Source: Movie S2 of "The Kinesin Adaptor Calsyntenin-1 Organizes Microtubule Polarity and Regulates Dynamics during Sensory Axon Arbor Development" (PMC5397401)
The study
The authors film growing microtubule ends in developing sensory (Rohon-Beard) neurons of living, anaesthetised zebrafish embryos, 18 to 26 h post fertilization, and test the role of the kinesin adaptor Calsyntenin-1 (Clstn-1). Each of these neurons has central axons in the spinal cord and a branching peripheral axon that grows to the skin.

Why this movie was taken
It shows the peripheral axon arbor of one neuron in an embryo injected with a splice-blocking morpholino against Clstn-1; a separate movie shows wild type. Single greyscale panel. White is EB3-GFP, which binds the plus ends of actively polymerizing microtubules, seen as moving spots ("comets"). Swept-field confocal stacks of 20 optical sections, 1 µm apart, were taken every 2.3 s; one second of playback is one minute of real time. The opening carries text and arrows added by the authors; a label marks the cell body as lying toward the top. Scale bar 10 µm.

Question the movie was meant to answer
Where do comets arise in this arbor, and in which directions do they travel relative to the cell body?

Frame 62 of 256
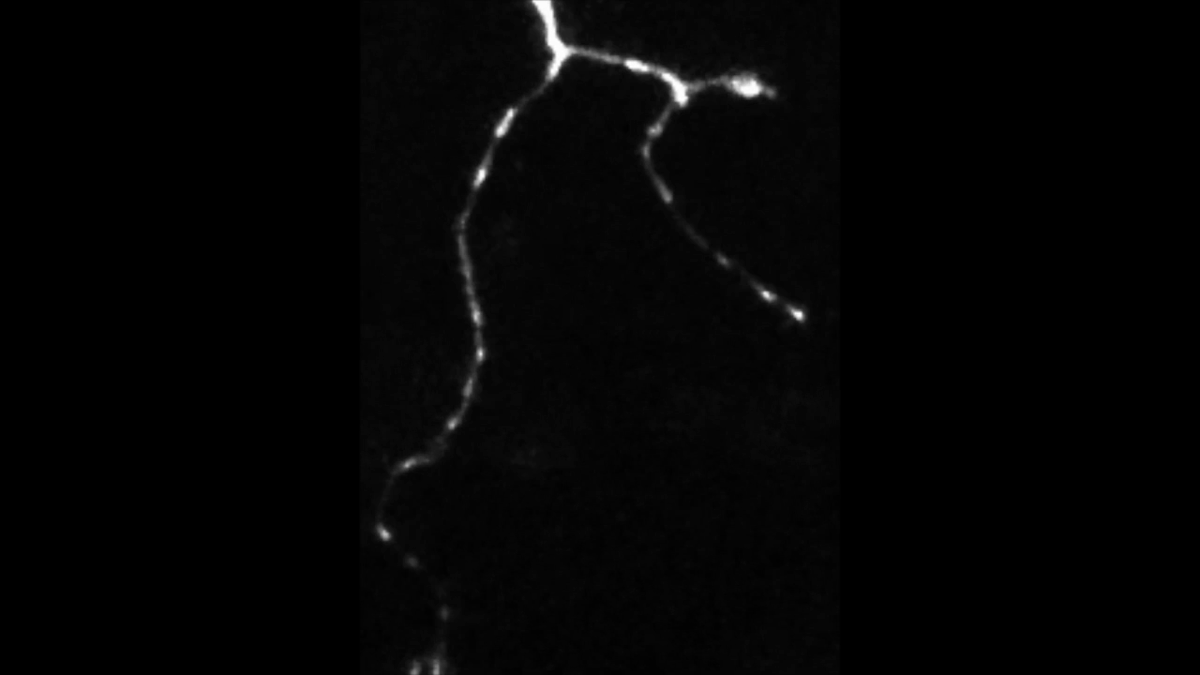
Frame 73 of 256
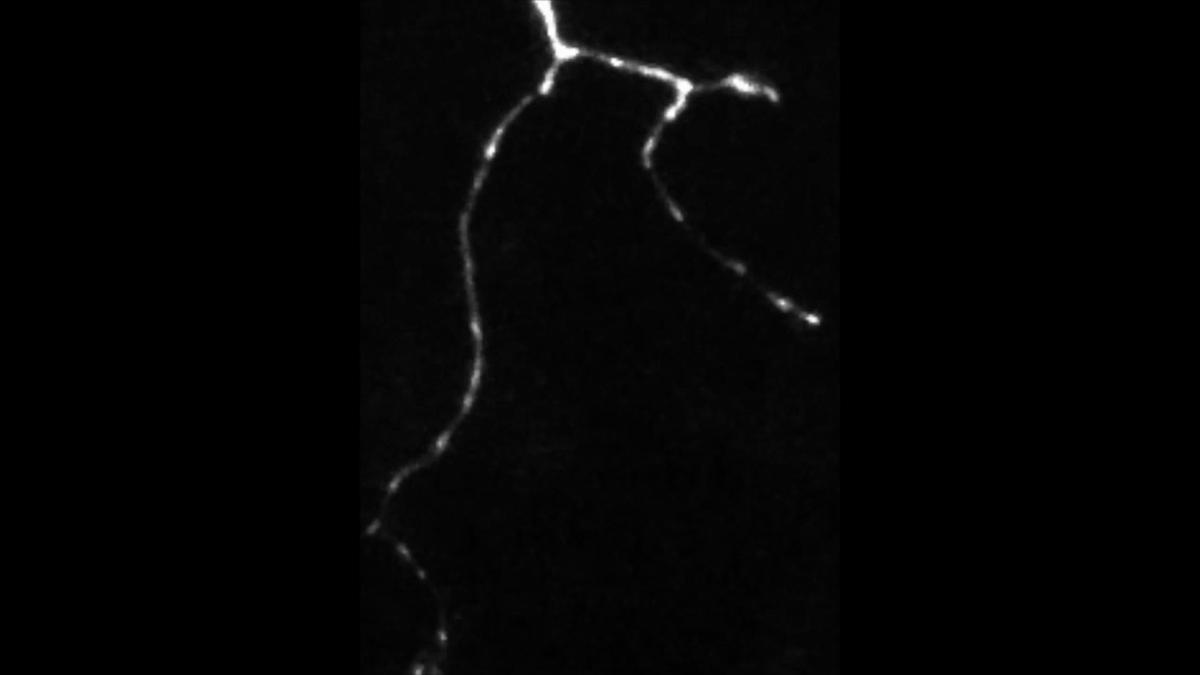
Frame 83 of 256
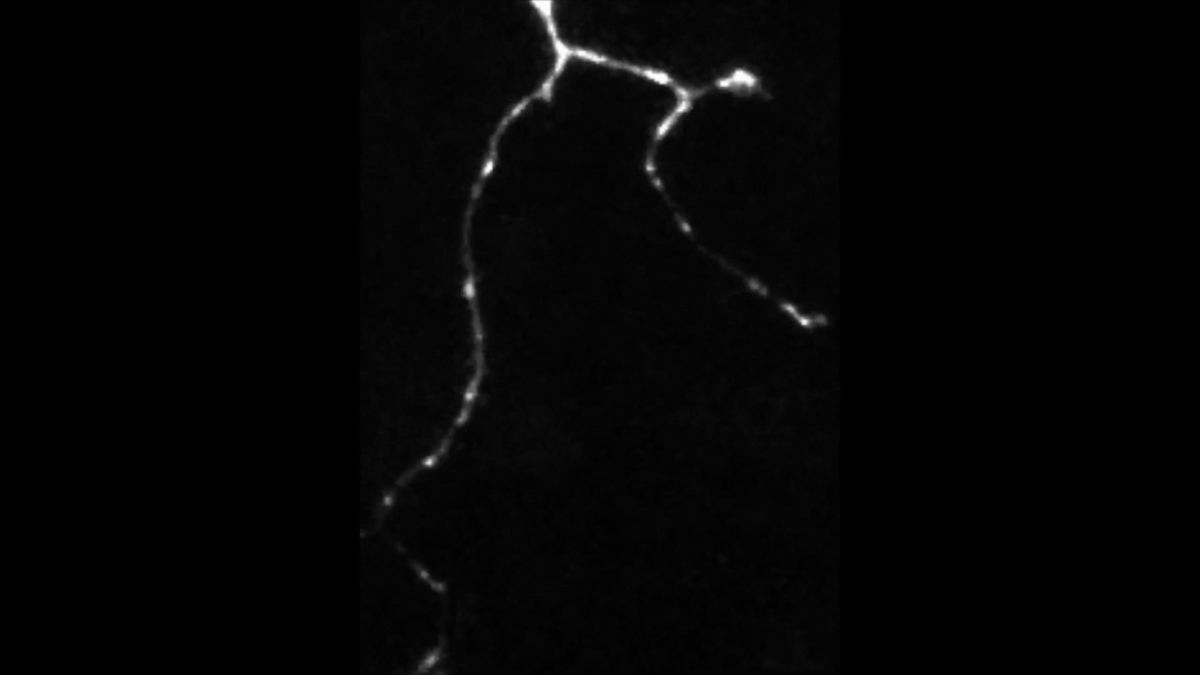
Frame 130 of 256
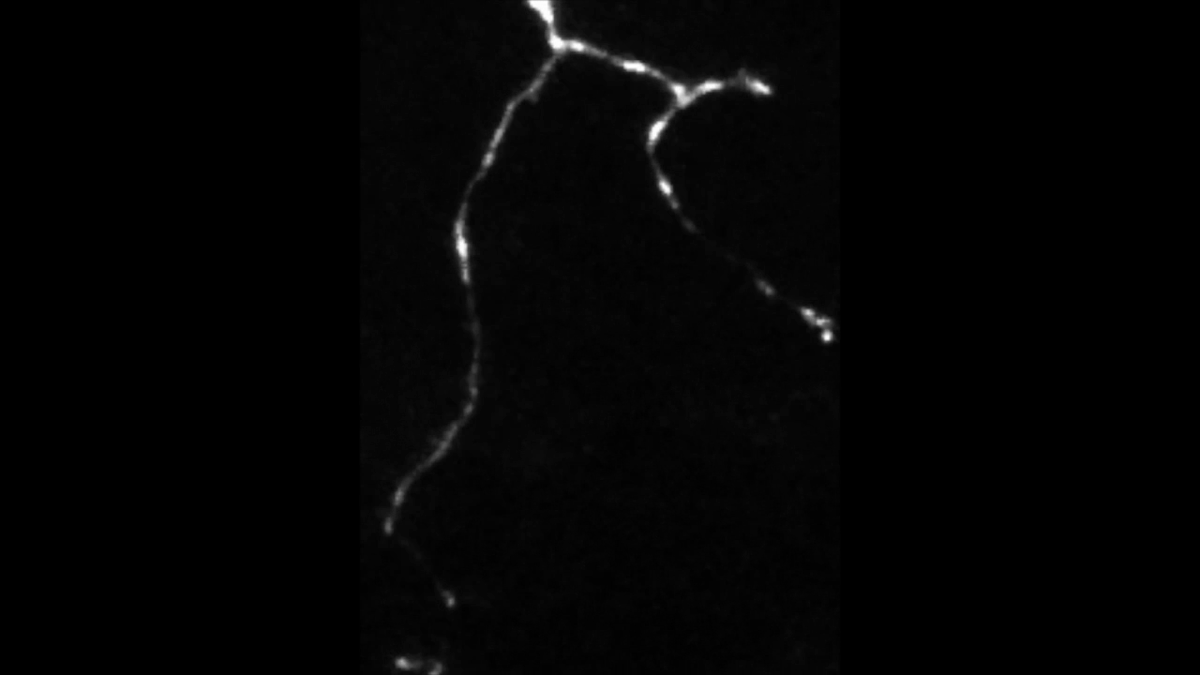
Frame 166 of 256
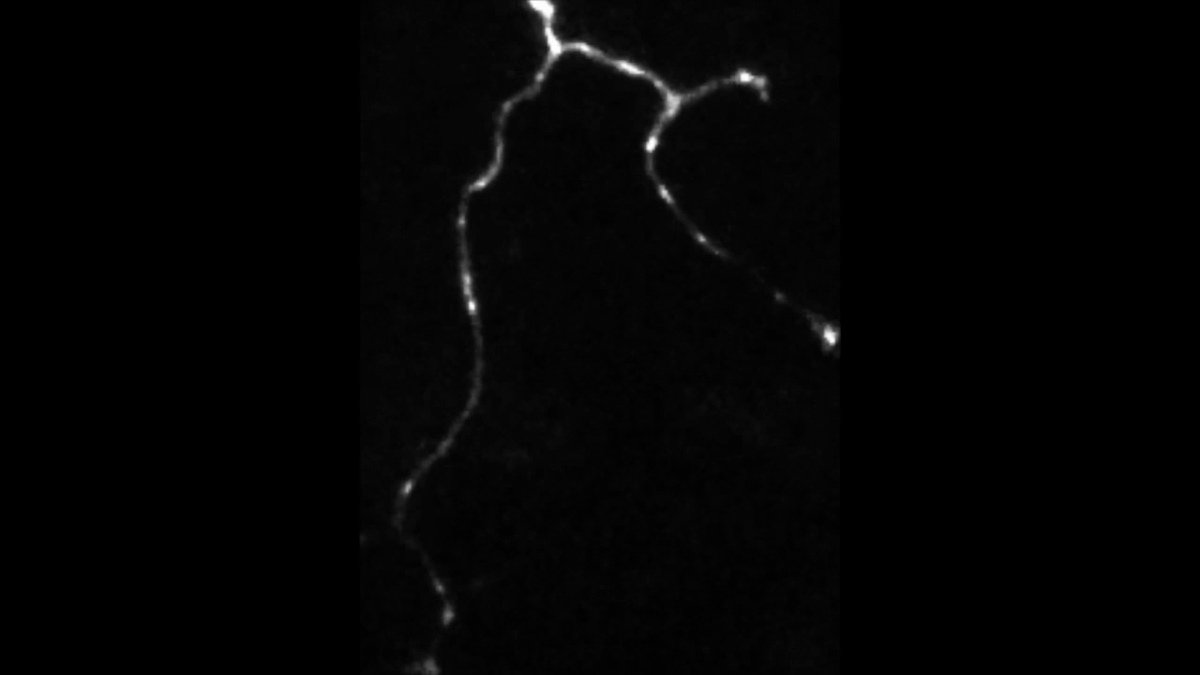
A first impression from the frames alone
Comets leave the short process toward the fork, and a strong EB3 signal then enters the sister branch: possible growth around the fork from one daughter into the other. Seen: EB3 leaves the bulbous short process along its neck (around frame 95), the fork brightens (frame 103), and by frames 117-124 a strong elongated signal sits at the base of the slender branch and advances past its elbow by frame 146. The earlier notes found no comet arriving from the parent branch just before. Inference: a plus end growing inward from the short process may turn into its sister. There it would count as anterograde although its minus end lies in another branch, so polarity counts made branch by branch would miss it. Such a microtubule would link two daughters without passing through the parent. A new start at the fork or an unresolved parent comet would look similar.

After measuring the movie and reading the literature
Microtubule tip may turn into a sister branch
In one zebrafish sensory neuron with reduced Calsyntenin-1, two growing microtubule tips left a short side process toward a fork, and after one of them a spot moved step by step around the inner edge of the fork into the neighbouring branch, although a new tip starting at the fork is not ruled out.

Growing microtubule ends in axons normally run away from the cell body. With Clstn-1 reduced, more run inward, many starting near growth cones and forks. What happens when such an end reaches a fork?

The evidence against a turn comes first. Spots pass the base of the slender branch often, so one would follow an arbitrary moment within the observed delay 60-76% of the time. Their position across the branch also does not reveal where they came from. Sequence alone therefore proves nothing. In the reported event the inward comet reaches the inner corner at frame 100 and waits; between two consecutive stacks (frames 103 and 105) the patch splits, with a spot appearing over 1 um away on the branch side. That is a split, not a slide, and a fading node spot may have fed the corner. What the first reader described is there, and the visible parent comet does arrive too late, but the event does not show one end turning.

The second inward comet is better evidence. It pauses in the neck, then in frames 124-136 a spot moves around the corner into the slender branch at 7.1-7.7 um/min, like the inward comets before it, while the node spot stays in place. A cross-section through the fork shows the same steady slide. Even so, the pause of some 14 s and an outward comet leaving the same place allow an inward end to stop and new ends to start. The spot also dims mid-way.

So the count is two inward comets at one fork of one neuron, both followed by a spot entering the sister branch, and one stepwise passage. I give that passage a little under even odds of being a single turning end.

Seen: spots, their paths, speeds and pauses. Untested: identity across the pause, where the minus end lies, any mechanism, and any role of Clstn-1. Six wild-type forks and two mutant forks showed no passage, but almost no inward comets reached the wild-type forks and the mutant data are poor. The original z-stacks, a lattice label or photoconversion would be needed.

All five source figures and the supplement were checked. Figure 3C appears to show this neuron and a retrograde comet in the parent segment, but no passage between sisters. In fly dendrites, kinesin-2 steering is described as preventing just such turns away from the cell body. What is left as new is one probable example in a vertebrate axon, and the inference that segment-by-segment counts would score it as both retrograde and anterograde.

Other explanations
1) The inward comet stops at or near the corner and new ends start there, growing outward into both daughters. For: pause, outward comet each time, the split in event 1; nucleation at dendrite branch points is reported (abstract only, PMC7067398). Against: the continuous slide in event 2. About 0.35 for event 2, 0.45 for event 1.

2) A node or parent comet enters the slender branch unresolved. For: in event 1 the node spot fades as the corner brightens; node material enters the branch at f139-144; branch-base position cannot exclude it. Against: the visible parent comet is too late in event 1; the node spot does not move in event 2, and the f124-128 spot lies on the far side of the corner from the node. About 0.25 for event 1, 0.15 for event 2.

3) Crossing: a node comet goes out to the short process while the short-process comet turns into the slender branch. A variant of the main reading that explains the outward comets.

4) Drift, duplicate frames, display: excluded by; about 0.05.

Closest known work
Nearest, opened at keyword passages: PMC5940173, Drosophila dendrites. It says kinesin-2 steering prevents a microtubule growing into a branch point from turning away from the cell body and making plus-end-out polymer (citing Mattie 2010 and Weiner 2016, not opened). Same: an inward-growing end turning outward at a fork. Differs: fly dendrite. Left as new: one probable direct track of such a turn in a vertebrate axon arbor.
PMC7394546 (opened at keyword passages): comets turn in fly neuron somas, kinesin-2 dependent; soma, not axon fork.
PMC9596160 (opened at keyword passages): klc4 mutant Rohon-Beard axons, segment kymographs; no sister-to-sister passage in the passages read.
PMC7067398 (not opened, abstract): nucleation at dendrite branch points, supports rival 1.
PMC5397401: source paper (opened).

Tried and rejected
Wide kymographs mixed the three branches near the fork and were replaced by narrow paths. Using branch-side position to tell origin was tested and failed; using arrival-departure timing was tested and failed. My earlier claim of no position gap in either event was wrong for event 1 and is withdrawn. A possible reverse passage at f196-226 was not counted because a parent comet merges with it. Drift and duplicate frames rejected. Mutant-movie forks too poor for a firm negative.

